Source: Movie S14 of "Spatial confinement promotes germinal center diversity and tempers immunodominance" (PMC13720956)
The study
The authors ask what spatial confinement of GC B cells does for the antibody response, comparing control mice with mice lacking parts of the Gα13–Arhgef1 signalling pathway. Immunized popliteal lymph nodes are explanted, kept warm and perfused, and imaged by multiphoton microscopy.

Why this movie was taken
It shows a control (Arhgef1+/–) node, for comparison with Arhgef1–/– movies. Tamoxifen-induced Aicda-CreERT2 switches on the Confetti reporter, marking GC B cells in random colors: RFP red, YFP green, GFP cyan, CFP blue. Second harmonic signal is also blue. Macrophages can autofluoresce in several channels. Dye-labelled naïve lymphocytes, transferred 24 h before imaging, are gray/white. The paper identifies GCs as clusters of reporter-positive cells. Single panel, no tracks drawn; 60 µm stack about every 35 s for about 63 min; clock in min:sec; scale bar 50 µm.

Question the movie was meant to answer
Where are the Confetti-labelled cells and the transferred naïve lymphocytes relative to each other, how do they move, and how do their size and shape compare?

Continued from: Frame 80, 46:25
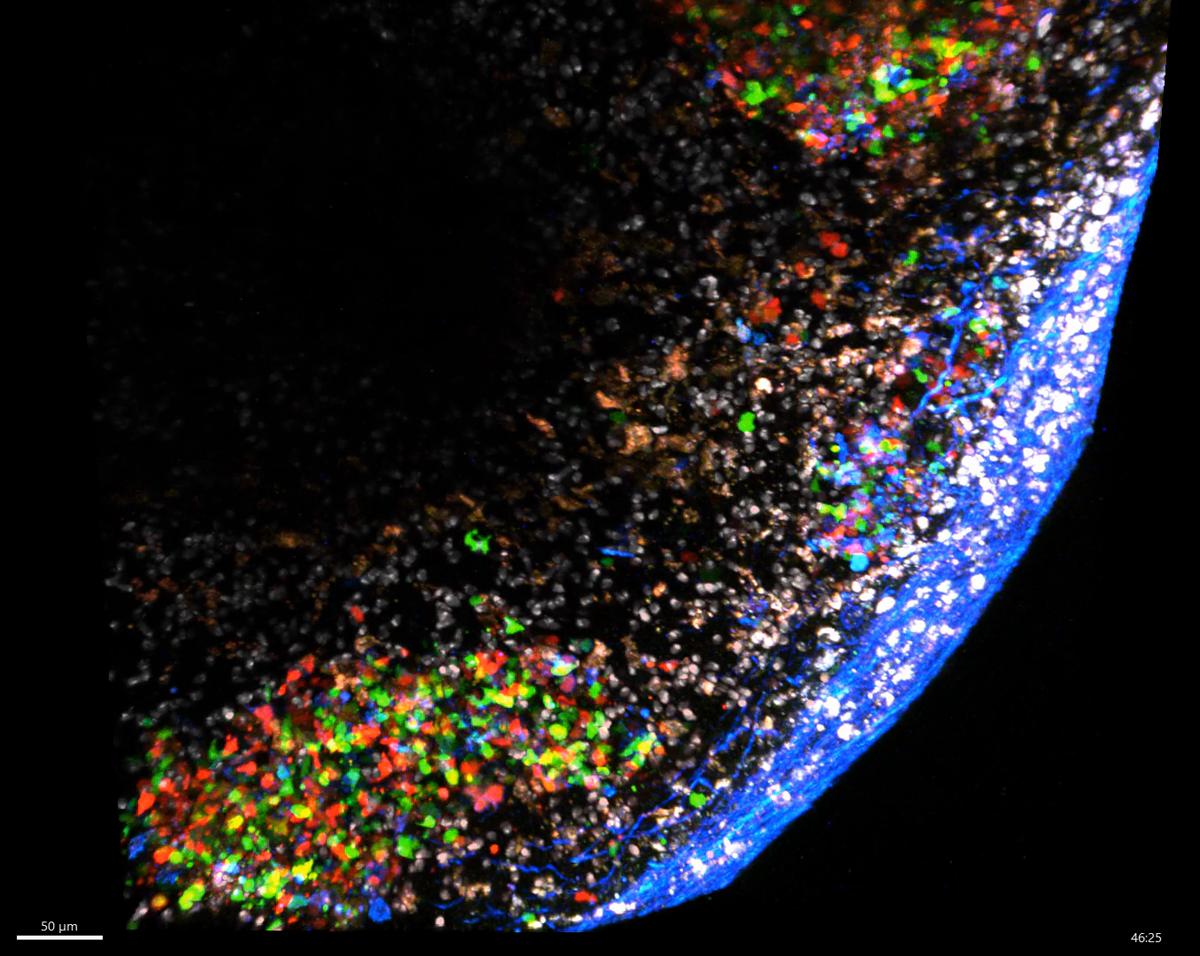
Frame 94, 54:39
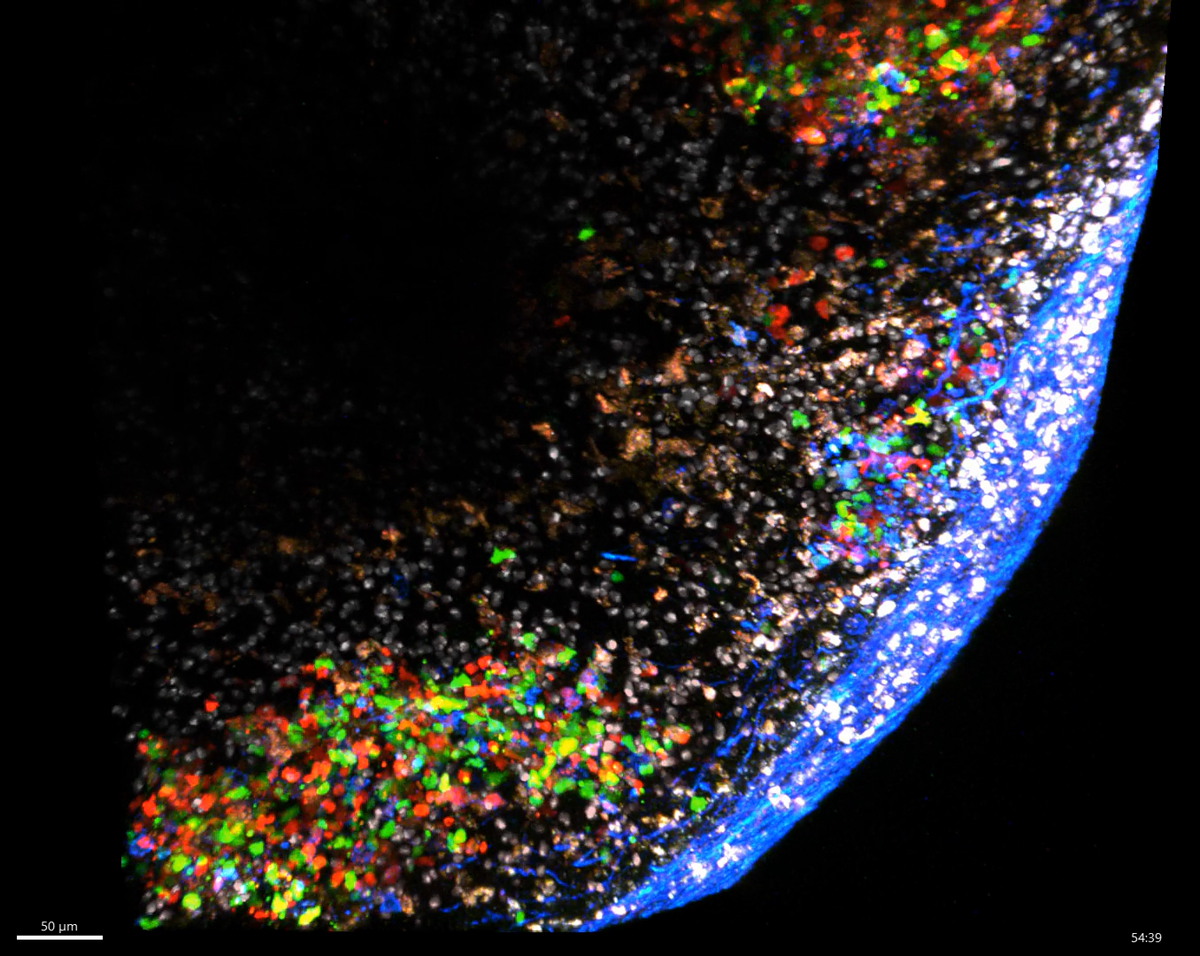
The GC B cells still hold their two large territories while exchanging neighbours, and the cells outside continue slow, individual wandering. The irregular YFP-positive cell beyond the lower GC stretches to nearly 30 µm by about 48 min, then contracts and repeatedly sprouts short protrusions. It gains only about 15 µm along the GC's flank (under 2 µm/min), so frequent reshaping again yields little travel, probably because its protrusions compete or grip poorly.

The YFP-positive cell that lingered just outside that GC creeps about 10 µm until it abuts the border; entry is not seen. The YFP-positive cell that appeared near 45 min shifts about 30 µm toward the subcapsular cluster (3–4 µm/min), reaching its margin as it dims. With such mixed destinations, no common cue is evident. Below the upper GC, a faint YFP-positive cell, probably the one that faded near 45 min, shows again at about 47 min, moves farther from that GC while barely visible and brightens near 53 min. It came back into the imaged depth rather than out of the GC.

Many GC B cells now look rounder, perhaps from slower crawling or a shifted imaging depth. Naïve lymphocytes remain smaller and mainly outside.

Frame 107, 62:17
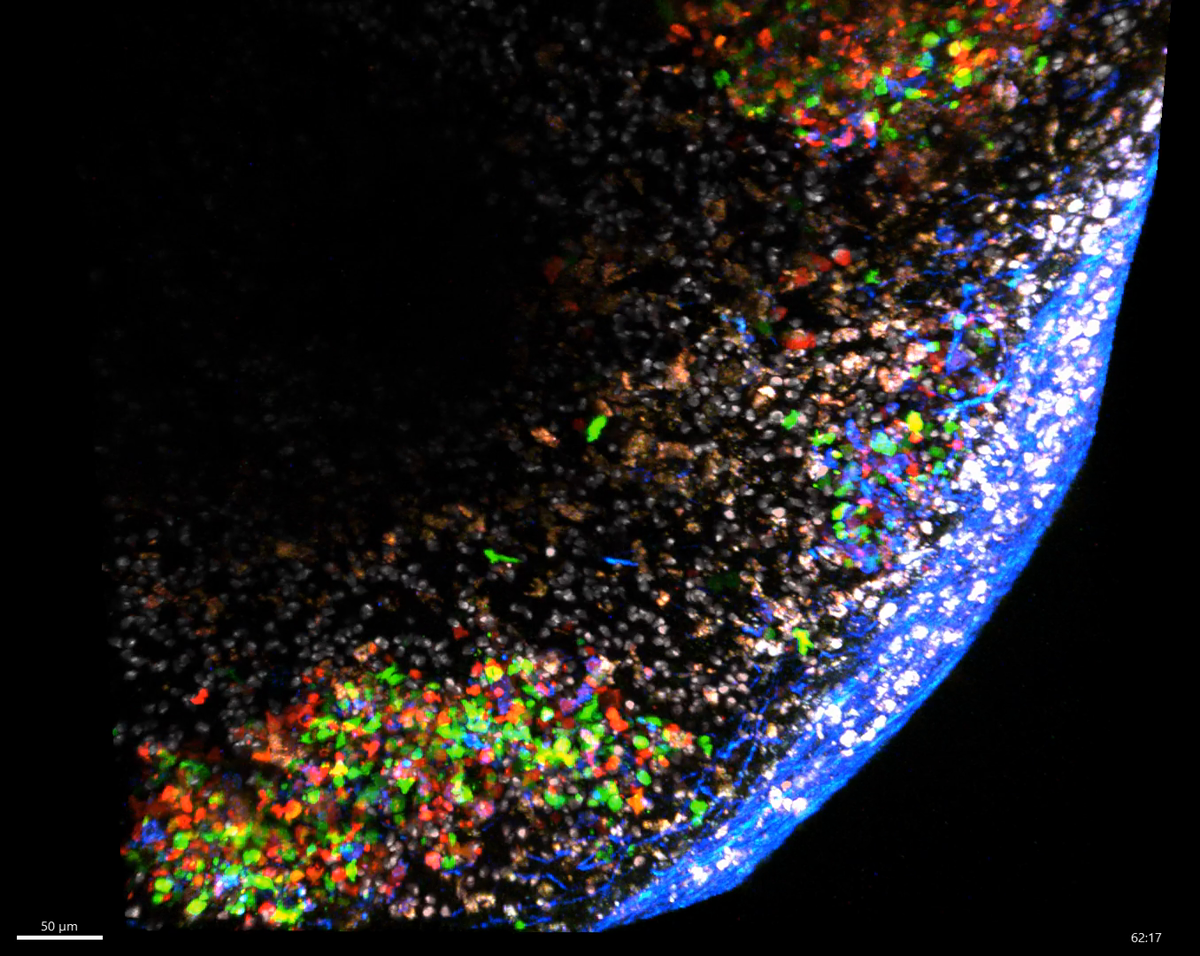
The GC B cells end the hour still crawling and swapping neighbours inside two large territories. The territories are not quite as they began: the lower GC's capsule-facing flank lies 25–40 µm farther out than at the start, while the upper GC has become dimmer, with about half its bright-cell coverage. Opposite changes in two GCs of one drifting node suggest shifting depth more than spreading cells. Rounded and angular cells still mix, so the rounding noted earlier did not become general arrest.

The irregular YFP-positive cell beyond the lower GC stretches to about 25 µm by 57 min, slips back about 15 µm and rounds up near 60 min, then extends and returns to within about 5 µm of its position at 54:39. Repeated protrusion and contraction thus yield almost no net travel, probably through unstable polarity. The YFP-positive cell at the margin of the subcapsular cluster also turns, moving about 10 µm back from it after 57 min without entering.

Between the GCs, another YFP-positive cell emerges near 60 min, forks and elongates almost in place. An RFP-positive cell appears about 15 µm outside the lower GC and dims. Depth changes probably explain both, though the RFP-positive cell could have left the GC unseen.

Naïve lymphocytes remain smaller, rounder and mostly outside. This is consistent with Gα13–Arhgef1 signalling confining motile cells, but testing that requires the Arhgef1-deficient nodes.

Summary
Activated B cells proliferate and compete for antigen and T cell help in GCs, while naïve lymphocytes recirculate around them. In other work, Gα13, acting through Arhgef1, inhibited GC B cell migration and confined the cells to the follicle centre (PMC11362015). In this control node, Confetti-positive cells form two large GCs and a smaller subcapsular cluster at 0:00 and still do at 62:17. Inside, they reshape and exchange neighbours throughout. The lower GC's border facing away from the capsule stays within about 10 µm. Its capsule-facing flank ends 25–40 µm farther out, after correction for lateral drift, while the upper GC dims; depth drift probably contributes to both.

Outside, individual cells wander without a common direction. One small YFP-positive cell crawls away from the lower GC from 3:30, turns near 9:30, comes back to the border, slides along it and is lost near 24 min without entering. Another moves away from the upper GC between 30 and 34 min. An irregular YFP-positive cell advances between 15 and 21 min, stretches and recoils around 25 min, sends its front 30 µm back along the GC's flank from 33 min, then pulls that front in near 39–42 min and makes little net progress. No stream of cells leaves a GC.

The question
The movie answers this partly. Position is clearest: Confetti-positive cells cluster and naïve cells mainly surround them. Naïve-like cells over the lower GC number roughly half to three-quarters of those around it, but in the gaps between Confetti-positive cells they are about as dense as outside, so masking and overlap in the 60 µm stack prevent a claim of exclusion; reviewed imaging also finds GCs less closed than once thought (PMC5165234). GC B cells crawl yet stay grouped; isolated Confetti-positive cells range from fixed to about 8 µm/min. Followed over 3.5 min, naïve cells and lower-GC cells shift similarly, about 4–5 µm at the median against under 1 µm for a fixed cell; these are low estimates, because fast cells are lost, and show no clear difference. Confetti-positive cells are about 9–10 µm across and 12 µm long, angular or elongated; naïve cells are rounder and about 5–6 µm, though saturated reporters exaggerate the gap. Arhgef1's role cannot be judged without mutant movies.

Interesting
First, the irregular YFP-positive cell uncouples reshaping from travel: its front reaches 30 µm while its rear holds, then the front, not the tail, snaps back. Poor grip at the new front, a narrow gap or unstable polarity could explain this. I am confident of the behaviour, in one cell, but not its cause. Imaging actomyosin reporters with integrin or ROCK inhibition would test it.

Second, a mostly RFP-positive group near the subcapsular cluster persists from 0:00 to 62:17, loosening and rounding by 29:58 and dimming later. It could be related cells, or memory cells or plasmablasts outside a GC. Persistence is fairly sure; identity is speculative, since shared color does not prove clonality. Photoactivation, sorting and BCR sequencing, with CD138 and GL7 staining, would test this.

Third, two YFP-positive cells come up to a cluster margin, one at the lower GC near 19 min and one at the subcapsular cluster near 56 min, and both turn back. They could be memory cells or plasmablasts that no longer respond to GC cues, or cells moving at another depth. The paths are clear but confidence in their meaning is low with two cells. Three-dimensional tracking of many border encounters, in control and Arhgef1-deficient nodes, would test it.

